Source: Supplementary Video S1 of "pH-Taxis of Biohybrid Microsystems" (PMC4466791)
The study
The authors attach several flagellated Serratia marcescens (ATCC 274) at random to 3 µm polystyrene beads to make "microrobots". They film free bacteria and microrobots in a closed, flow-free channel, 500 µm wide, where diffusion from two side channels sets up a stable pH gradient across the width (image y-axis). Three gradients were used: pH 6.0-7.6, 3.8-5.4 and 8.2-9.8.

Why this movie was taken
It appears to join several recordings. The opening is phase contrast of free bacteria (black and white dots), probably in the pH 6.0-7.6 gradient; "1x" is probably playback speed. The pattern seems to repeat across the width, possibly an artefact. A later part shows fluorescent microrobots (green dots) with tracking overlay: circles, ID numbers and red paths; the top-right number is probably a frame count. The gradient in each microrobot part, and which side is acidic, are not certain. The methods give 40x, 88 fps for bacteria and 10x, 5 fps for microrobots. No scale bar is visible in the two frames seen.

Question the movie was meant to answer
How are free bacteria and bacteria-propelled beads distributed across the channel, and how do they move, in a pH gradient?

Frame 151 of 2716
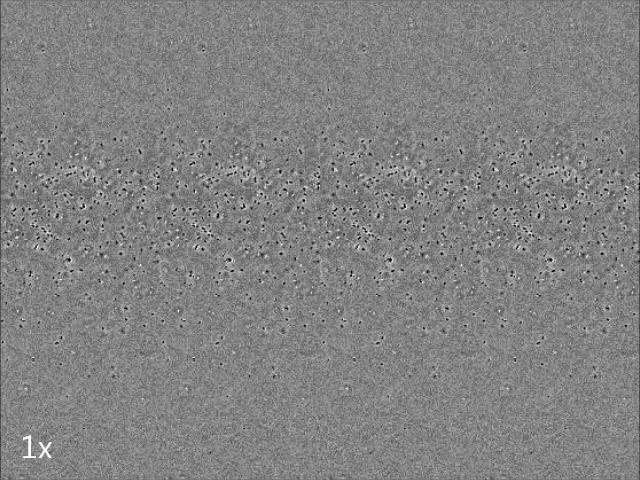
Free Serratia marcescens have gathered into a band running along the channel, probably because they are sensing the pH gradient across it and settling where pH suits them. Cells, dark or bright by phase contrast depending on focus, crowd a zone just above mid-field. Their density falls abruptly on one flank, tails off gradually on the other, and drops almost to nothing toward both margins. The arrangement repeats along the channel, so the copies are not independent evidence.

Each cell is a rod driven by rotary flagellar motors. In the related E. coli, counterclockwise rotation bundles the flagella for a run, and clockwise rotation breaks the bundle for a tumble. There, the receptors Tar and Tsr respond oppositely to pH and act through CheA and phosphorylated CheY to set tumbling frequency. Runs toward a preferred, near-neutral pH last longer, so cells accumulate there from both sides; Serratia probably works similarly.

A band away from both edges fits such two-sided avoidance, but one frame shows neither swimming nor the band forming, and uneven loading or oxygen sensing could also contribute. The experiment asks whether this bias survives when several randomly attached cells must together push a 3 µm bead.

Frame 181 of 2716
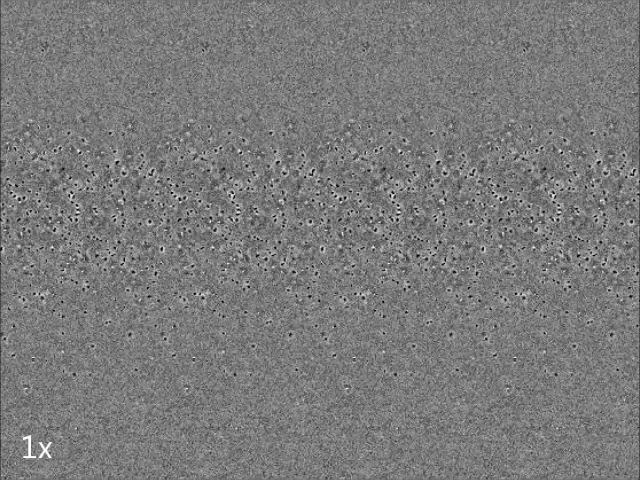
The band is holding while its members keep swimming, so it looks like a dynamic balance rather than a deposit of immobile cells. The clusters and gaps within the crowded zone are completely rearranged between these frames, and few cells can be matched from one to the next, yet the margins stay nearly empty. If playback is real time, Brownian jostling would move a bacterium only about its own width over this interval, so flagellar propulsion is the likelier cause.

Cells probably run out of the band constantly. In E. coli, a run into worsening pH raises phosphorylated CheY and triggers an earlier tumble, turning many cells back, while random reorientation keeps the band from narrowing to a line.

The dense zone now reaches slightly further into the gradually thinning flank, and its opposite edge looks less abrupt than I first described. This change is small, and cells moving in and out of focus could produce it, so I would not call it migration.

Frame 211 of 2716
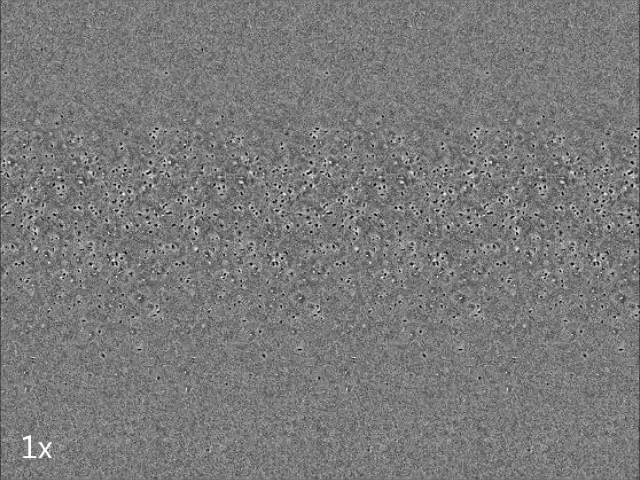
The band persists while individual cells keep turning over, which strengthens the case for a dynamic balance. Its crowded core stays in nearly the same part of the channel even though its local arrangement is again completely reshuffled. A tight knot of cells on the thinning flank gathers and loosens again within this interval, so these neighbours are probably crossing paths rather than sticking together in an aggregate.

Where rod shapes can be resolved, the cells point in many directions rather than lining up across the channel. That fits a biased random walk, known from E. coli, in which the gradient changes how long runs last rather than steering each cell.

The thinning flank now holds fewer stragglers, so its slight extension in my last note was not sustained. Those cells may have swum back or left focus, and without tracks I cannot tell which. A few isolated cells remain beyond the band on both sides, so the low-density margins are not completely closed to them.

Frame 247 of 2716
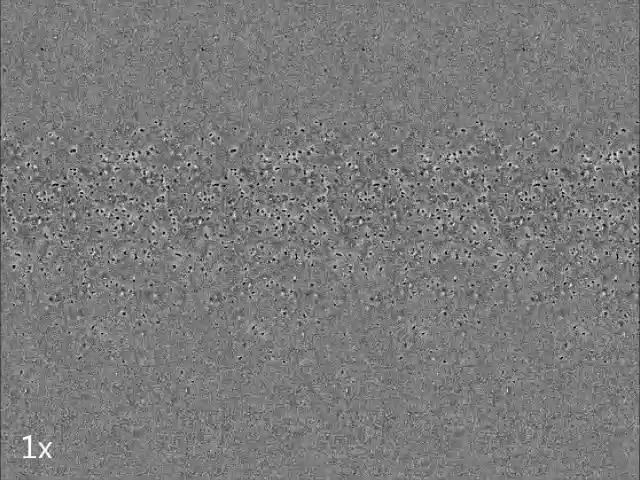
The swimming population still occupies the same band, with no sustained shift or narrowing, while its internal arrangement is again replaced. A small group at the more abrupt edge keeps its place briefly and then disperses, so these cells were probably neighbours for a moment rather than a bound cluster.

I leaned too hard on persistence as evidence of a dynamic balance. If playback is real time, only a few seconds have passed since my first note, and cells that keep tumbling and changing direction would spread a broad band only modestly in that time, even without pH sensing. The clip therefore shows turnover well, but cannot separate active maintenance from slow spreading.

At least one dark spot in the margin beyond the abrupt edge has not moved, so it is probably a stuck cell or debris. My remark that stragglers show swimmers reaching both margins is correspondingly weaker on that side.

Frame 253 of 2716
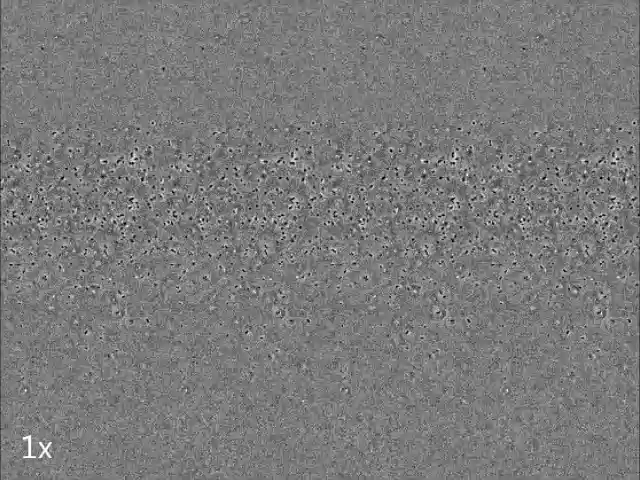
The free bacteria keep swimming within the same band, and this short interval changes nothing at the population level. Almost no cell can be matched from one well-separated image to the next, but that holds throughout the recording, so it is not a special jump here. In related swimming bacteria, cells cover a few tens of micrometres per second. At real-time playback they would therefore move several body lengths in a fifth of a second, far enough to lose track of neighbours in the crowded core.

An image held for a few frames would be a matter of playback, not a pause in the flagellar motors, which nothing should halt all at once.

An immobile dark spot in the margin beyond the abrupt edge keeps its position, so the field is the same. The crowded core and its thinning flank match those before, although different cells or cell positions make up the band. My estimate that only a few seconds have passed since the first note therefore still stands, provided playback is real time.

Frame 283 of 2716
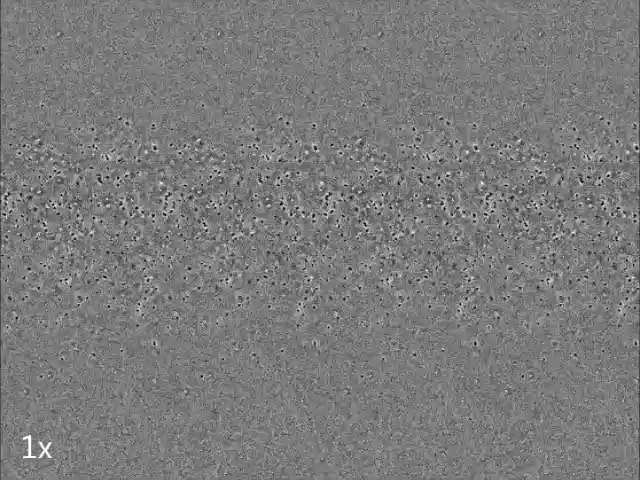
The bacteria go on changing places throughout the band, as expected of cells whose flagellar motors keep running. Positions are replaced repeatedly across this interval. A loose group on the thinning flank stays recognizable for a short time and then breaks up, as expected of neighbours swimming independently.

That flank holds a slightly larger share of the cells by the end, roughly 32% against 28%, while the core stays in place and the outer margins remain sparse. This could be cells making longer outward excursions, but the flank has filled and emptied before, and cells entering focus would look the same, so I would not call it net spreading. A small spot far beyond this flank keeps its position, probably a stuck cell or debris, so the field itself has not drifted.

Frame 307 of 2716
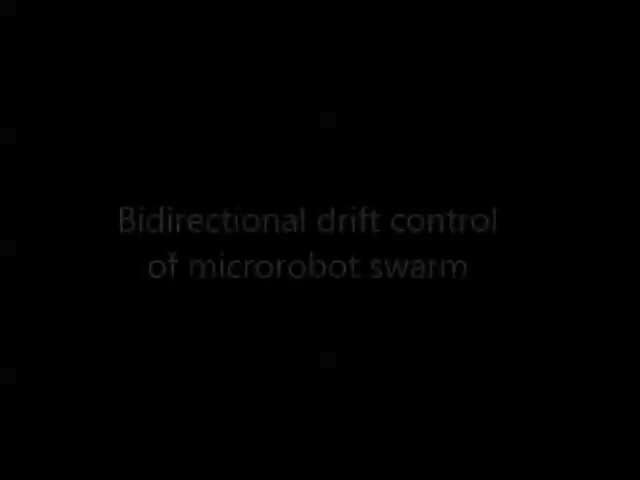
The free bacteria keep exchanging places up to the end of their recording, and their band never collapses or moves to a margin. In the last moments roughly a third of the cells lie on the thinning flank, as just before, and the opposite edge stays put, so the band is neither spreading nor tightening measurably. The clip shows where the swimmers are and that they turn over, but not how the band formed.

The recording then gives way to a title announcing bidirectional drift control of a microrobot swarm, which is the authors' claim and not yet evidence. The movie's opening title called the free cells' behaviour bidirectional pH taxis, so the word probably means approach to a preferred pH from both sides. If so, beads should converge on a similar band. Because a bead's attached cells sense almost the same pH, their runs could lengthen together along favourable headings, even if they push in different directions.

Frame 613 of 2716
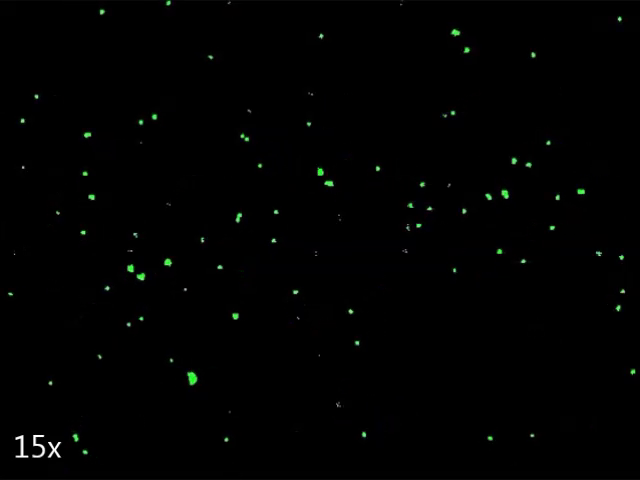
The bead-carrying bacteria are gathering from both sides toward the middle of the channel, much as the free cells were distributed. When the swarm first appears, microrobots lie across nearly the whole width. By the end most occupy a broad central band, and both margins have thinned. The attached cells probably still bias their runs by pH, and their shared signal survives pushing a 3 µm bead, though Brownian tumbling of the bead likely blurs it. This matches bidirectional taxis in the sense of convergence on a preferred pH within one gradient, probably pH 6.0-7.6.

Several bright clumps also travel the same way along the channel, faster in mid-channel than near the margins. Independent swimmers would not do so, and this profile is what residual flow between walls would give. It runs at right angles to the convergence, but it brings in new microrobots, so not every change in density is migration. The largest clump stays outside the band, perhaps because it is too big for its bacteria to steer.

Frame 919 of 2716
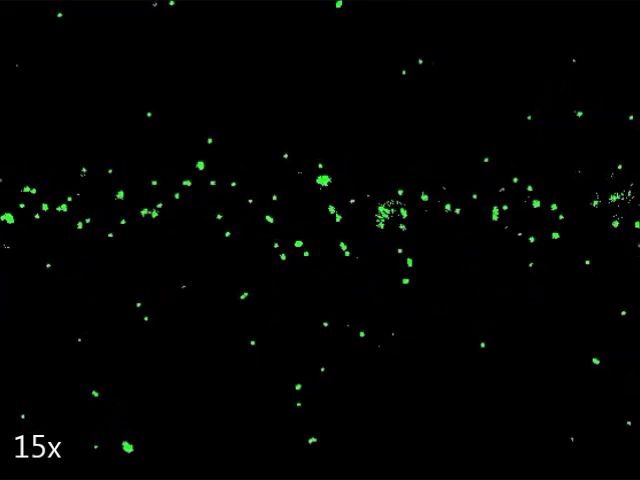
The microrobots have drawn into a narrow band close to mid-channel, so attached bacteria probably still bias their bead's movement by pH. At the start they were only loosely banded, with a bit under a quarter of them in the densest eighth of the channel. That share reaches about 40% halfway through and nearly half by the end. The band is thus still tightening, but more slowly, as expected when drift toward the preferred pH comes to be balanced by random turning. The scattered beads still on both flanks fit that balance.

Diffusion could not do this: a bare 3 µm bead would wander only several micrometres over a few minutes, and diffusion would not concentrate beads. Passive diffusiophoresis, in which ion gradients move particles, remains possible; only bacteria-free beads would rule it out.

Large clumps now also occur within the band, which weakens my suggestion that size prevents steering, although others remain outside. The beads in view keep changing along the channel, so some may have converged upstream and been carried in.

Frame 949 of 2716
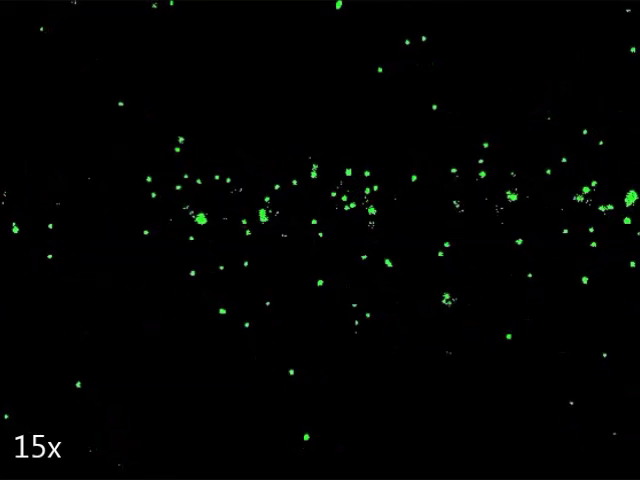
The microrobots keep their central band, though it is slightly looser than in my last note, with more beads just outside its core on the flank that tapers into the sparser margin. That loosening is within the wandering expected around a plateau, where pH-biased runs balance random turning, so I would not call it a reversal.

Flow and swimming are partly separable here. A clump on that flank travels steadily along the channel while edging toward the band, whereas beads in the opposite margin move the same way much more slowly. Slower movement near the walls supports residual flow. Another large clump, near the margin, moves against this drift and away from the band before fading, perhaps driven by its own bacteria: single headings need not point toward the preferred pH, only the average must.

The downstream stretch of the band also thins abruptly, faster than drift could clear it, so beads dropping below detection is likelier than dispersal.

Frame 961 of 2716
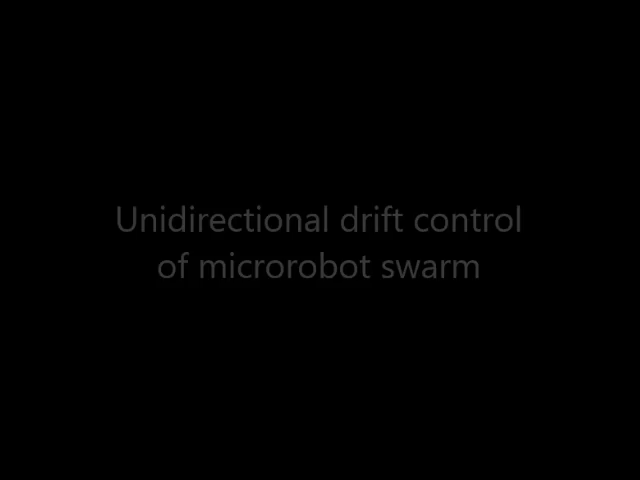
The bead-carrying bacteria are still banded near mid-channel when their recording ends, so nothing suggests they were leaving the preferred pH. The swarm then gives way to a title announcing unidirectional drift control, with no new cells or beads to judge yet.

The contrast with "bidirectional" fits the reading of that term as convergence from both sides within one gradient. Unidirectional drift should instead come from a gradient lying wholly on one side of the preferred pH: with pH 3.8-5.4, attached cells should lengthen runs toward higher pH, and with 8.2-9.8 toward lower pH.

If so, beads should shift toward one wall and build up there. Swimmers often collect at walls without any gradient, but would be expected at both, so the asymmetry is the useful test. A one-sided shift alone would still not exclude passive diffusiophoresis.

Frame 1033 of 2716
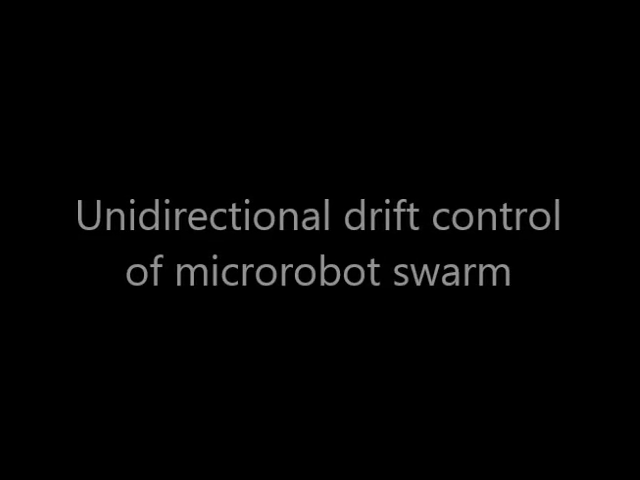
No bacteria or microrobots are visible in this interval, only the title for the unidirectional part, so the system gives no new evidence about its response to pH and my prediction of a one-sided shift remains untested.

One thing to watch for next is swimming speed. Flagellar motors in E. coli and probably Serratia run on the inward flow of protons, and strongly acidic or alkaline surroundings can disturb the proton motive force or internal pH and slow them. If speed alone varied, beads would tend to collect where their bacteria swim slowest, probably at the harsher pH. pH sensing should instead carry them toward the milder side, so the two explanations predict opposite outcomes. Only movement across the channel counts, because residual flow along it could also look unidirectional.

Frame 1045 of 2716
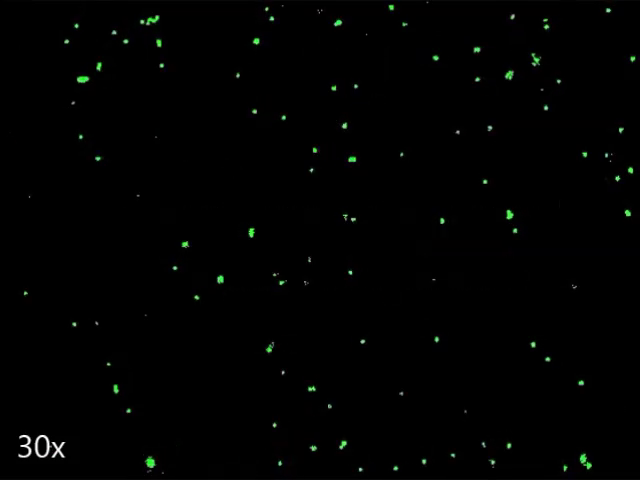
The bead-carrying bacteria come into view in the unidirectional part, still spread across the channel with no central band. This single frame shows no drift yet, but it gives a starting distribution. Microrobots are commonest in the third of the width near one margin, fewer near the opposite margin and sparsest in the middle. Loading, residual flow or drift before recording could each have produced this imbalance. pH-biased swimming would therefore be supported only by further change from here, not by a crowded margin alone.

The particles vary from small spots to large, irregular clumps, which are probably several beads held together, perhaps by shared bacteria. The swarm's members thus probably differ in cell number and arrangement, and hence in speed and turning.

The 30x label, if it is playback speed, means each second of movie covers half a minute, enough for weakly biased random swimming to accumulate into drift. Which gradient this is remains unstated.

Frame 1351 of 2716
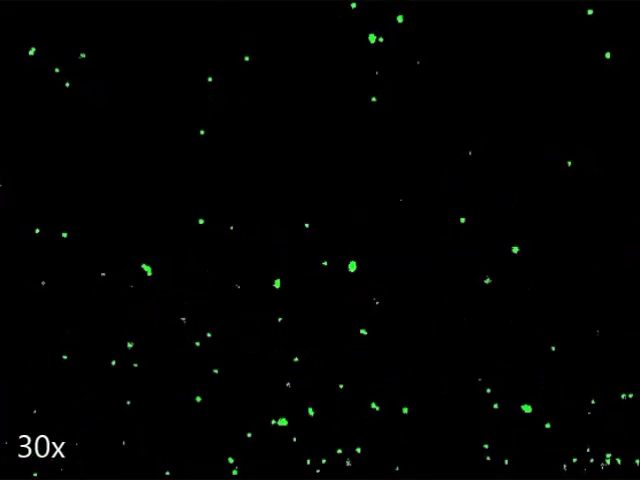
The microrobots are now drifting across the channel, one way, away from the margin whose third held the most at the start and toward the opposite side. The third near the starting margin keeps about three quarters of its beads early on, then clears markedly around mid-interval, from about 43 at the outset to about 17. The displaced population crosses the middle, and the far half's share rises from about one half to nearly three quarters, with only scattered beads left behind. This meets my test of change from the starting distribution, and it would fit attached bacteria lengthening runs toward more favourable pH, enough to bias the bead's average path.

Large clumps cross mid-channel along with small spots. Similar progress across sizes is not obviously expected of independently propelled beads, so a slow cross-channel flow or diffusiophoresis also remains possible. The far margin was itself already crowded at the start, and its build-up is still modest, so many beads are probably in transit.

My contrast between pH sensing and slowed motors needs one thing the movie does not show: which side is acidic.

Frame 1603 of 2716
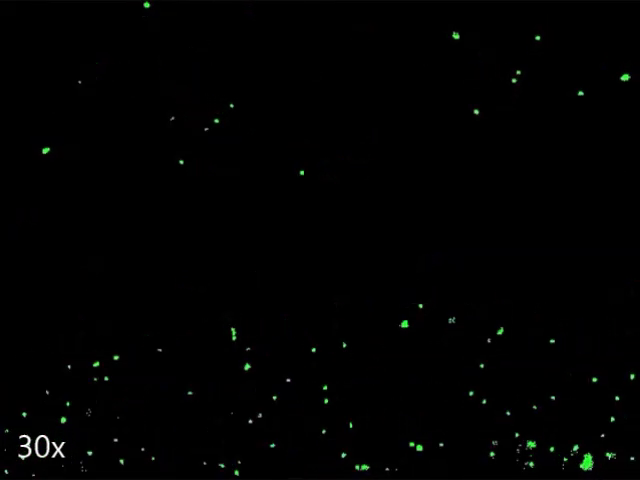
The microrobot swarm has become more one-sided, and a nearly empty zone has opened across mid-channel. That zone clears steadily through the interval, not in one late step: roughly 15 to 20 beads in its centre at the start, about half as many a third of the way through and only a few at the end. More than three quarters of the beads then lie in the third nearest the far margin. They are densest close to that margin but still spread through the region, as expected if pH-biased runs compete with random turning. Trapping at the wall could add to the pile-up: in a similar assay, bead-carrying bacteria that swim into a side wall mostly become immobilized (PMC5604384).

The beads near the starting margin do not dwindle: roughly as many are there at the end. They may carry few or no working bacteria. In an L-serine gradient, Serratia-driven beads that stayed scattered were typically without attached cells (PMC4995368). A harsher pH slowing their motors, or arrival of new beads from along the channel, could also keep them there. A uniform cross-channel shift would not readily leave this group while emptying the middle, but position-dependent flow or diffusiophoresis could.

A large clump is now near the far margin beside many small spots. Beads may be aggregating there, or it may have arrived whole.

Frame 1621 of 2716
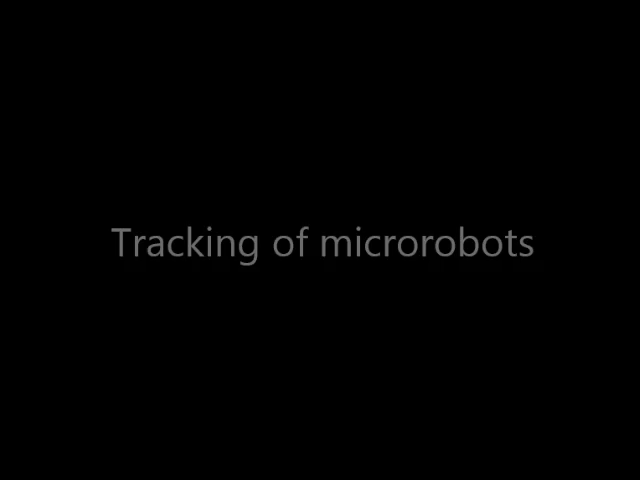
The bead-carrying bacteria were still concentrated toward the far margin, with mid-channel nearly empty, when the unidirectional recording cut out. Their disappearance is an edit to a title announcing tracking of microrobots, so the movie leaves open whether the one-sided distribution had reached a plateau.

Tracks could address what density alone could not. If attached bacteria bias their bead by pH sensing, its headings should persist longer toward the favourable side. If motor slowing dominates, speed should instead vary with position across the channel. Residual flow should add a similar displacement to neighbouring beads and carry passive ones too, while diffusiophoresis should add a steady cross-channel drift.

A bare 3 µm bead in water would lose its heading by Brownian rotation over roughly ten seconds, so straight travel lasting much longer would point to flow or to something stabilizing orientation, such as a nearby wall. Curved or looping paths would suggest that off-centre cells are turning their bead.

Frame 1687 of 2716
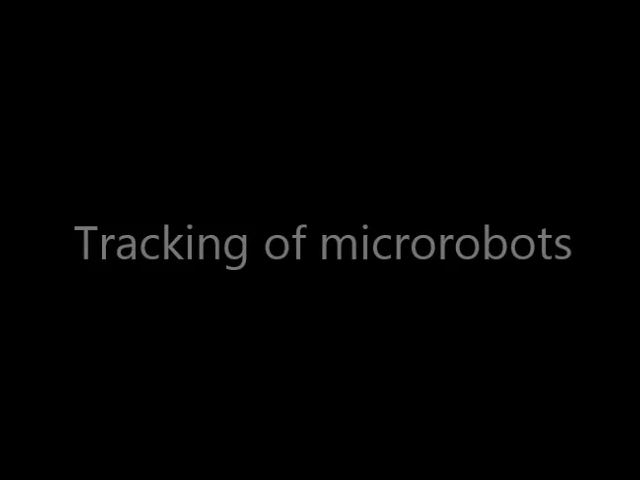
No bacteria or microrobots are visible in this interval, only the tracking title, so the system gives no new evidence about pH-biased swimming and the cause of the one-sided drift remains open.

One limit matters before the tracks appear. In E. coli a tumble lasts only about a tenth of a second or so, shorter than the 0.2 s between images if the stated 5 fps applies. Several attached cells probably also switch their motors largely independently, so one cell's tumble would change the bead's net force and torque only partly. A bead's path should therefore show the combined output of its bacteria, blurred by Brownian rotation, rather than individual runs and tumbles. Any pH bias will probably be subtle in a single track and need averaging over many beads.

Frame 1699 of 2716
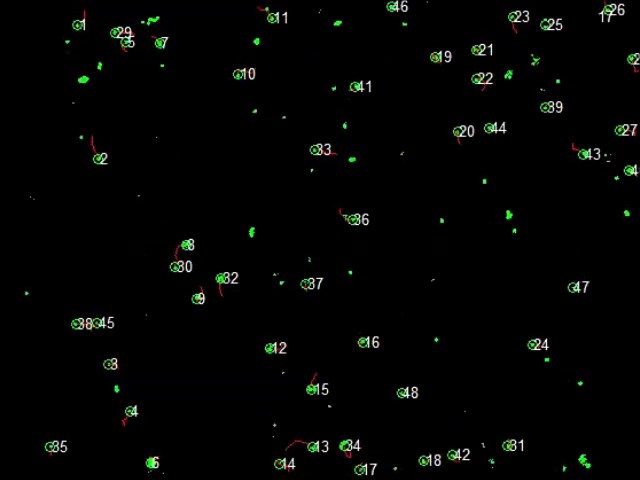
The bacteria are visibly propelling their beads, and neighbours go different ways. The swarm is not a new one: bead positions match the start of the unidirectional part, so this is the same recording shown again with tracks, and whatever drift it shows is not an independent repeat. Bead 9 heads toward one margin while 32, close by, heads toward the other, and 8 and 30 begin almost touching and then part. Shared flow or diffusiophoresis would push neighbours similarly, so neither can dominate movement over this short time, though a slower drift could still underlie it.

If the corner number counts images at 5 fps, about three seconds have been tracked. The longest paths cover roughly a twentieth of the field, perhaps 5–10 µm/s if the field spans the channel, whereas Brownian motion would shift a bare bead only about 1–2 µm. Flagellar thrust is therefore the likely cause.

Bead 13 follows an arc, as expected if off-centre cells apply torque, while 6, a large clump, barely moves, perhaps because its bacteria are few for its size, opposed or stuck. The swarm is spread across the channel, and headings this mixed reveal no pH bias yet.

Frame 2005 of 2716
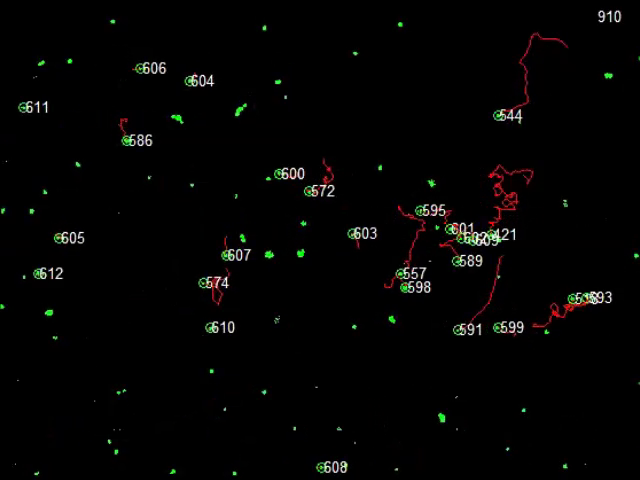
The attached bacteria push their beads along winding paths that wander locally yet sometimes add up to large displacements, as expected of propulsion whose heading keeps being randomized. Bead 107 knots around one spot midway through the interval, then moves on; 421 also turns tightly, whereas 591 traces a smooth arc. Off-centre thrust, Brownian rotation and changing motor states could produce this variety. A pause like 107's may also reflect opposed cells or brief contact with a surface.

Several longer-lived beads, including 107, 247, 398, 421 and 544, end displaced toward the same margin that bead 9 was approaching, the one the swarm drifted to when this recording was first shown. The average over circled beads agrees. Over steps of about three seconds they move toward that margin about 1.4 times as often as away, at only slightly higher speed, so their net drift is about a seventh of their typical speed. A bias in heading is what pH-biased swimming should give, and Serratia-driven beads climbing L-serine likewise drift mainly by heading (PMC4995368). However, circled beads also share a weaker shift along the channel, clearest in the half they are leaving, so residual flow probably contributes.

IDs pass 600 while only a few dozen beads are tracked at once, so many tracks are short or broken, and the long ones may not represent the swarm. Without a stated gradient, chemotaxis remains unproven here.

